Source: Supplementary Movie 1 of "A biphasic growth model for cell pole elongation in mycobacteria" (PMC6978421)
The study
The authors combine time-lapse atomic force microscopy (AFM) and optical microscopy to measure how individual mycobacterial cells, and each of their two ends (poles), lengthen between birth and division.

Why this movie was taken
It is part of the basic description of the AFM method. Live Mycobacterium smegmatis (presumably wild-type mc2 155; the movie legend gives no strain) sit on a PDMS-coated glass coverslip in 7H9 medium at 37 °C, with no drug treatment mentioned. Single panel, 3D rendering: the shape comes from the AFM height channel, and the AFM error channel is overlaid as a skin to bring out fine surface detail. The colour is false colour, not fluorescence, and there is no molecular marker. Surface features named in the paper are wave-troughs, division scars and protruding blebs; none is labelled in the frames. The frame interval, total duration and scale are not stated for this movie, and no clock or scale bar is visible in the frames supplied.

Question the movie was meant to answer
How do the shape, length and surface features of individual cells change over time as they grow and divide?

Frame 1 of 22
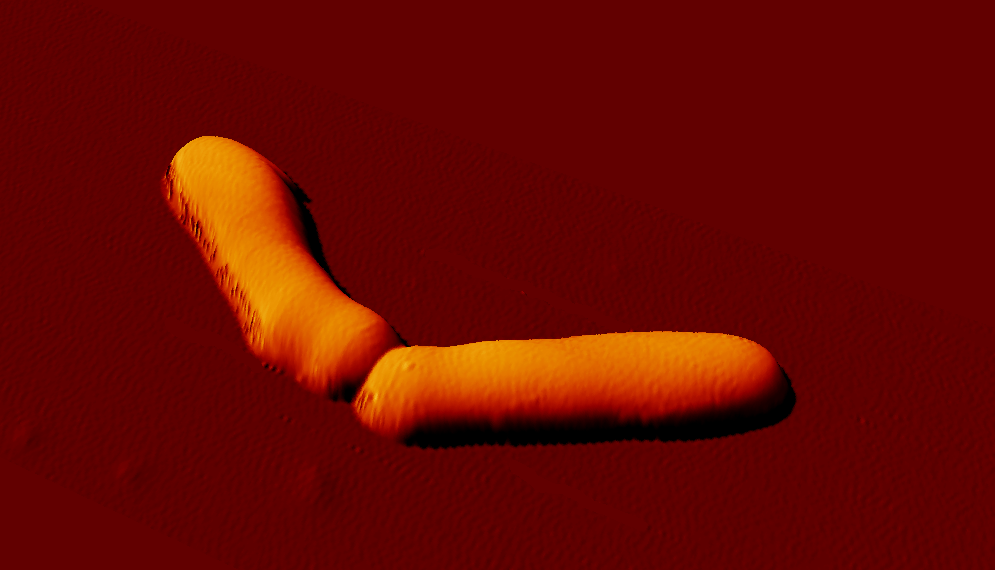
These are living *Mycobacterium smegmatis* rods, each enclosed by a stiff envelope of peptidoglycan, arabinogalactan and mycolic acids. Other work shows that mycobacteria elongate by inserting wall near their poles, where Wag31 (DivIVA) organises synthesis; the side wall still makes and edits peptidoglycan but does not visibly expand (PMC6191288). Surface features along the flank can therefore serve as landmarks for measuring how far each end advances. Every division gives a daughter one old pole, inherited from the mother, and one new pole made at the septum. The experiment asks how each cell and each pole lengthens from birth to division.

Two cells now meet end to end at an open angle, with a sharp cleft between them. They are probably sisters that have recently separated: mycobacterial daughters often snap into a V when the wall around the septum breaks on one side (PMC4999543). If so, the touching ends are the new poles and the free, rounded ends the old ones, although a chance meeting of two cells cannot be excluded from one frame. One cell bends and narrows gently along its length, perhaps a wave-trough, a type of site where mycobacteria have been found to divide (PMC10776010). Its partner is straighter and carries small bumps near the junction, possibly blebs or scar remnants. Neither cell shows a clear division furrow of its own.

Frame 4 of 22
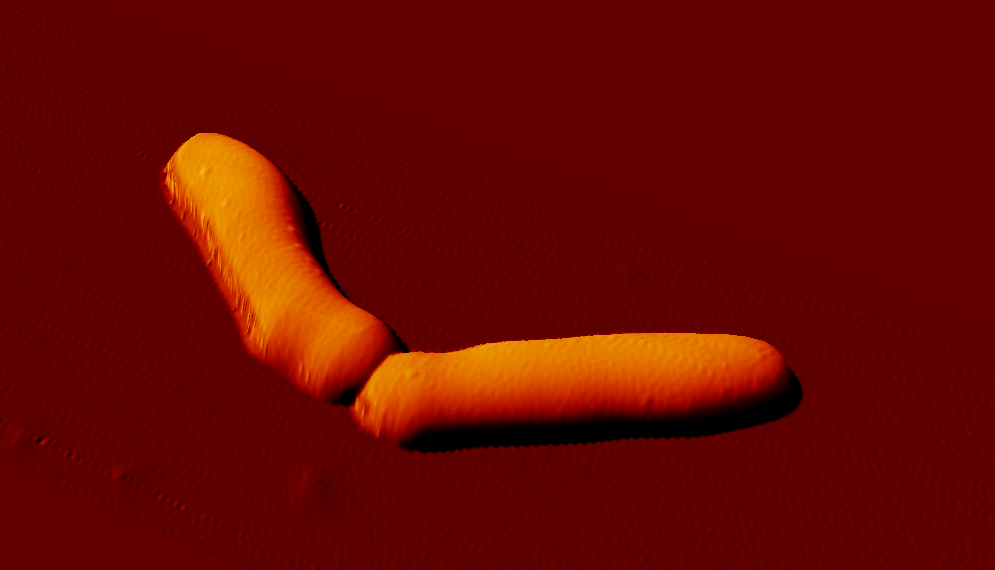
Both cells keep their shape and contact while growing slowly at most. The straighter cell becomes a percent or two longer, and the gain is not clearly confined to its free end, the presumed old pole. The bump beside the junction lies almost the same distance from the free tip as before, while its distance from the cleft widens slightly. Known work has the old pole outgrow the new one in mycobacteria (PMC10928101), but a change this small could also come from scan-to-scan distortion or a slight shift in how the two ends touch, so I would not yet assign growth to either pole.

The envelope changes more at fine scale. Small bumps now stand on both cells, including near the bent cell's free end, and persist over successive scans; they may be blebs of outer envelope material, though particles settling from the medium would look similar. The straighter cell also dips a little more clearly just beyond its junction end, perhaps a wave-trough. Neither cell has begun a visible division furrow.

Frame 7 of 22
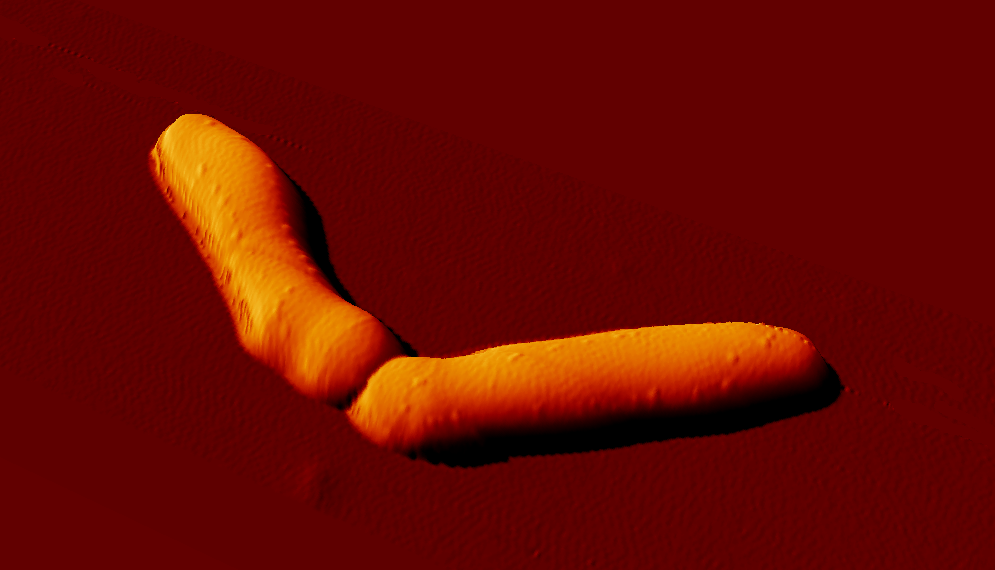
The straighter cell is now clearly elongating, most obviously at its free end. Its overall length rises by nearly a tenth, and its outermost bump ends up about twice as far from the tip, while the spacing between flank bumps stays constant to within a percent or two. This supports tip growth over drift or stretching of the whole wall: new peptidoglycan and mycolate layers are probably being inserted at the presumed old pole, while the older side wall does not expand. The bump beside the junction also moves slightly away from the cleft, a smaller gain than at the tip. The presumed new pole may therefore be growing slowly, although a shift in how the two ends touch could contribute.

The bent cell also extends at its free end, away from bumps on its flank. At frame 6 a faint line crosses it at the waist, possibly a pre-cleavage furrow over a septum, but its two halves remain continuous. More bumps stand out on both cells, although sharper scans may reveal rather than create some. The straighter cell swings slightly about the junction, narrowing the angle between the cells, so the two remain in contact but can pivot.

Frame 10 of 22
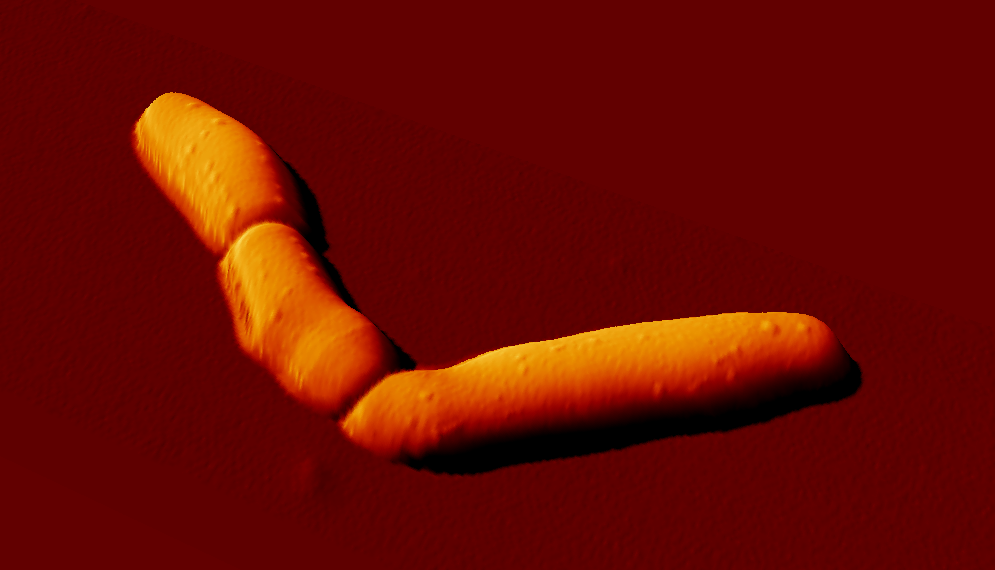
The bent cell divides. Its two halves are joined by continuous surface at frame 7, but by frame 8 a sharp cleft crosses the whole visible width at the persistent narrowing, where a faint transverse line had shown at frame 6. Bumps on either side of the site jump apart by roughly a twentieth of the cell's length in that one interval, far faster than the growth before it, so the wall is released mechanically. Septum completion is inferred here; other work suggests hydrolases such as RipA weaken the septal wall and turgor helps drive cleavage (PMC10928101, PMC10776010), and that the final separation in *M. smegmatis* takes about 10-20 ms, with daughters either snapping into a V or staying straight (PMC4999543). These daughters stay nearly aligned and in contact, and the one nearer the old junction has a domed new pole, probably septal wall bulging under turgor.

The straighter cell remains undivided and advances its free tip by a few percent while its flank bumps hold their spacing. Bumps on opposite sides of the old junction also draw apart by nearly a tenth, so at least one of the touching ends is probably growing too, although pivoting could add to this. Because the bent cell divides so soon, the pair was probably not newly separated at the start.

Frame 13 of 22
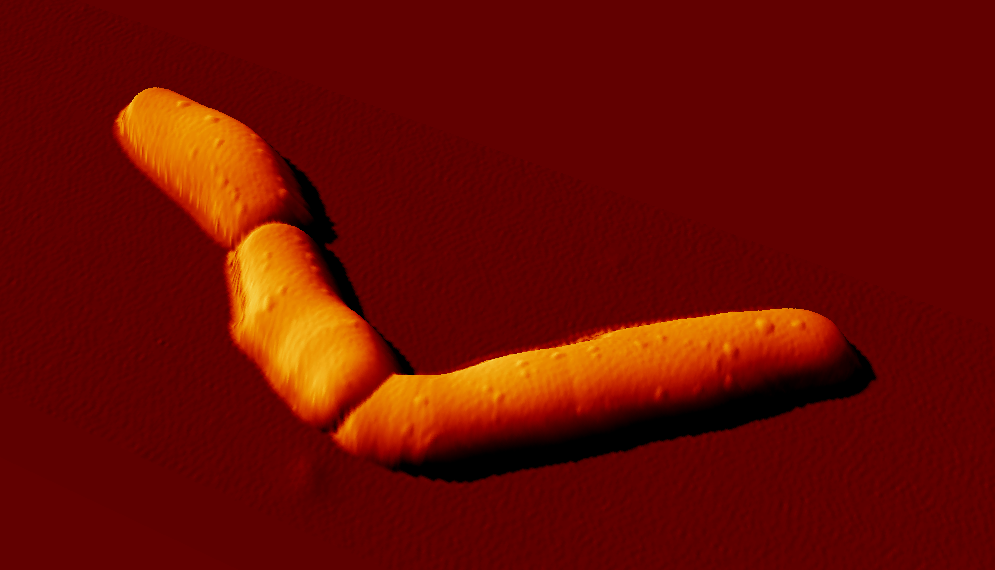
The two new daughters are growing unequally. The outer one lengthens by roughly a tenth, and its free end moves away from the nearest bumps by more than those bumps move from the division cleft. Most of the gain is therefore near the inherited old pole, where the elongation machinery was probably already working before division. The inner daughter shows no measurable net lengthening. Its septal pole is newly made, and its other end is probably the mother's younger pole; contact at both ends could also hold it back. By frame 13 its end at the old junction starts to stand higher, the first sign that it is lifting against its neighbour.

The sisters stay joined but hinge at the cleft, turning a nearly straight pair into a shallow kink. Remaining envelope links and growth against surface adhesion could both contribute.

The undivided cell gains a few percent, again beyond its outermost bumps, while the spacing from those bumps to the one near its junction is unchanged, so its side wall is not expanding. From about frame 11 a hairline mark crosses it partway along without any constriction, probably the surface trace of a septum or an early pre-cleavage furrow.

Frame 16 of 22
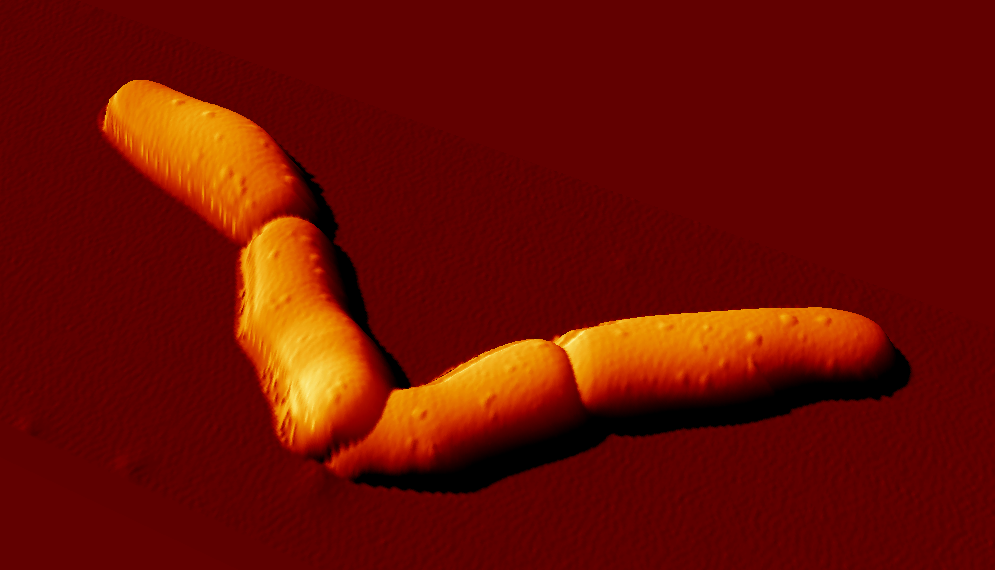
The straighter cell divides, again without a visible gradual constriction. The hairline mark still lies at the future cleavage site at frame 14, and by frame 15 it has become a deep cleft. Bumps on either side jump apart in that one interval, by about a twentieth of the cell's length, then hold their spacing. As in the first division, this is mechanical release rather than growth: turgor probably bulges the freed septal walls into new poles. The daughters hinge but stay in contact, and the one holding the presumed old pole is clearly longer, as asymmetric polar growth predicts.

The bent cell's inner daughter, whose end at the old junction was already rising at frames 13 and 14, now becomes clearly domed there and rides over its neighbour. The largest step in overlap comes in the same interval as the cleavage, so the new division may have pushed the neighbour under it, but the lift began earlier and needs another cause, perhaps growth at this end within a crowded chain. Both outermost cells continue advancing their free tips beyond their bumps.

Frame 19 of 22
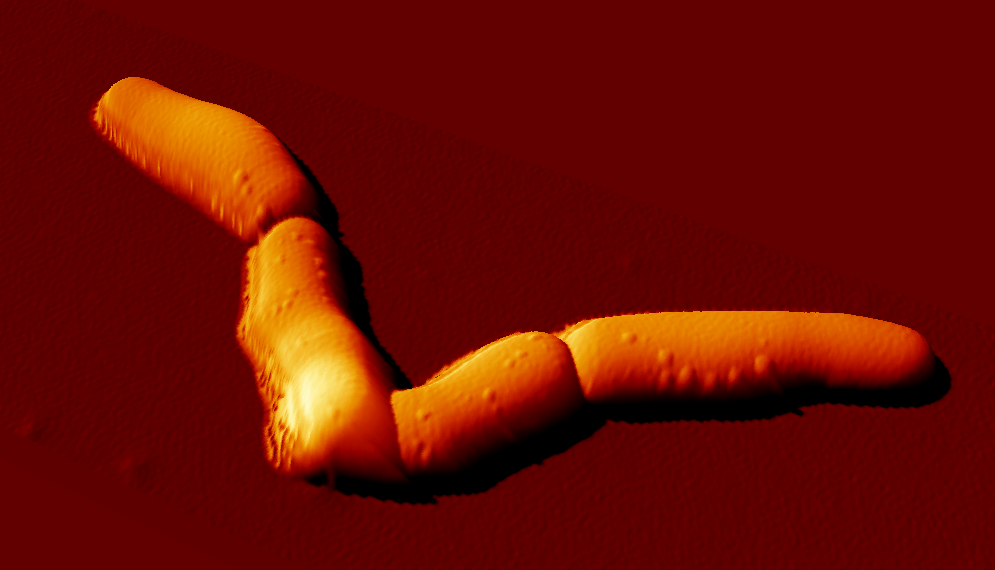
The outermost daughter of the straighter cell keeps elongating at its inherited pole. It gains slightly more than a tenth in length, mostly after frame 17; from frame 18 to 19 its tip advances while the nearest large bump barely moves from the division cleft. Its growth zone probably carried on through division. The bent cell's outer daughter advances its free tip only slightly.

At the old junction, the bent cell's inner daughter rises higher with each scan and spreads over its neighbour, hiding that neighbour's end by frame 18. Growth at this end, compression from the chain, or both could drive the overlap, so neither inner daughter's length is reliable now.

Bumps near both free tips vanish between frames 16 and 17, and those on the straighter cell's outer daughter regroup along one flank. A dotted trail at frame 18 suggests that the scanning tip drags loose material there. The two inner daughters, scanned by the same tip, keep their bumps in place, so the outer daughters may also have rolled, or their bumps may be more loosely attached. Bumps on the outer daughters are therefore safe landmarks only before frame 16 or after the regrouping.

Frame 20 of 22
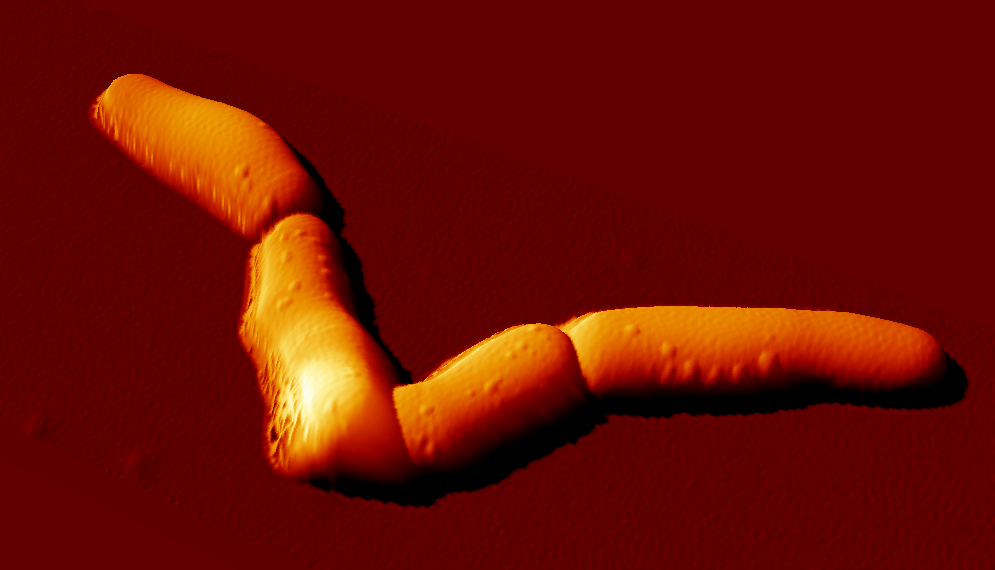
The two outermost daughters are probably still elongating at their free poles, while the bent cell's inner daughter goes on lifting at the old junction. Faint marks on the coverslip move almost as far as the inner cells and the flank bumps, so most of the apparent slide of the chain is scan drift rather than cells pushing one another. Relative to its bumps, which hold their spacing, the straighter cell's outer daughter gains about two percent in length at its tip. This still fits wall insertion at the inherited pole. The bent cell's outer daughter gains about one percent, close to the measurement limit.

At the old junction, the sideways overlap has stalled for this scan: the buried neighbour's bumps stay the same distance from the edge covering them. The covering end nevertheless stands out more strongly than before, as it has in every scan since frame 13, so the cell is probably still being raised, perhaps wedged between its neighbours. No cell shows a new cleft, so all four probably remain early in their cycles.

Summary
Mycobacterial rods lengthen by adding wall near their poles, then divide by splitting across a septum. Known work assigns these steps to Wag31-guided synthesis and wall hydrolases; no molecule is seen here. With no clock, times are frame numbers. Two touching cells, possibly sisters, elongate most clearly at their free ends. The straighter cell gains roughly a fifth in apparent length by frame 13, while its flank bumps keep their spacing; bumps also draw away from the old junction up to about frame 10, so a touching end probably adds some of the gain. The bent cell splits at its long-standing waist between frames 7 and 8, and the straighter cell between 14 and 15. Each split follows a faint transverse mark, seen at frame 6 and from about frame 11. The four descendants stay in a hinged chain. Both outermost daughters keep growing at the poles they inherited, which are probably the old ones; the straighter cell's daughter gains about 15 percent between frames 16 and 20. From about frame 13 the bent cell's inner daughter lifts at the old junction and then covers its neighbour's end, making the inner lengths unreliable.

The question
The movie answers this partly. Shape and length change by steady extension at the free poles (frames 1, 7 and 13), interrupted by abrupt cleavage that leaves domed new poles (frames 8 and 15). The bent cell's waist persists from frame 1 and becomes its division site, consistent with a wave-trough. Surface bumps become more evident up to frame 13 and hold their places well enough to show that the side wall does not expand, but on the outer daughters some vanish or regroup between frames 16 and 17, so blebs cannot be separated from loose material. The movie gives no absolute rates, no full birth-to-division cycle, and no clear test of when new poles begin growing: the junction ends seem to lengthen, but pivoting and later overlap confuse the measurement.

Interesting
First, both cells cleave within one scan interval, and at both sites flanking bumps jump apart by about a twentieth of the cell's length. Stored wall stress may be released mechanically, as the millisecond separation known in *M. smegmatis* suggests (PMC4999543). I am confident of the abruptness, less of the cause. Faster AFM with a membrane dye, osmotic shifts and RipA depletion would test it.

Second, the inner daughter at the old junction becomes the highest part of the chain by frame 20. Its lift starts by frame 13, before its neighbour divides, so that division cannot be the only cause. Growth confined between neighbours may lift a cell, although rolling or a height-rendering effect could contribute. Confidence is moderate. Raw height profiles and fluorescent D-amino acid labelling, on weaker and stronger adhesive surfaces, would separate these.

Third, the bent cell divides first although it is clearly shorter, and the straighter cell gives a longer outer daughter. If they are sisters, inherited pole age or unequal birth size may set different division timing. Confidence is low with one pair. Tracking many lineages from birth, with Wag31 and septum reporters, would test it.

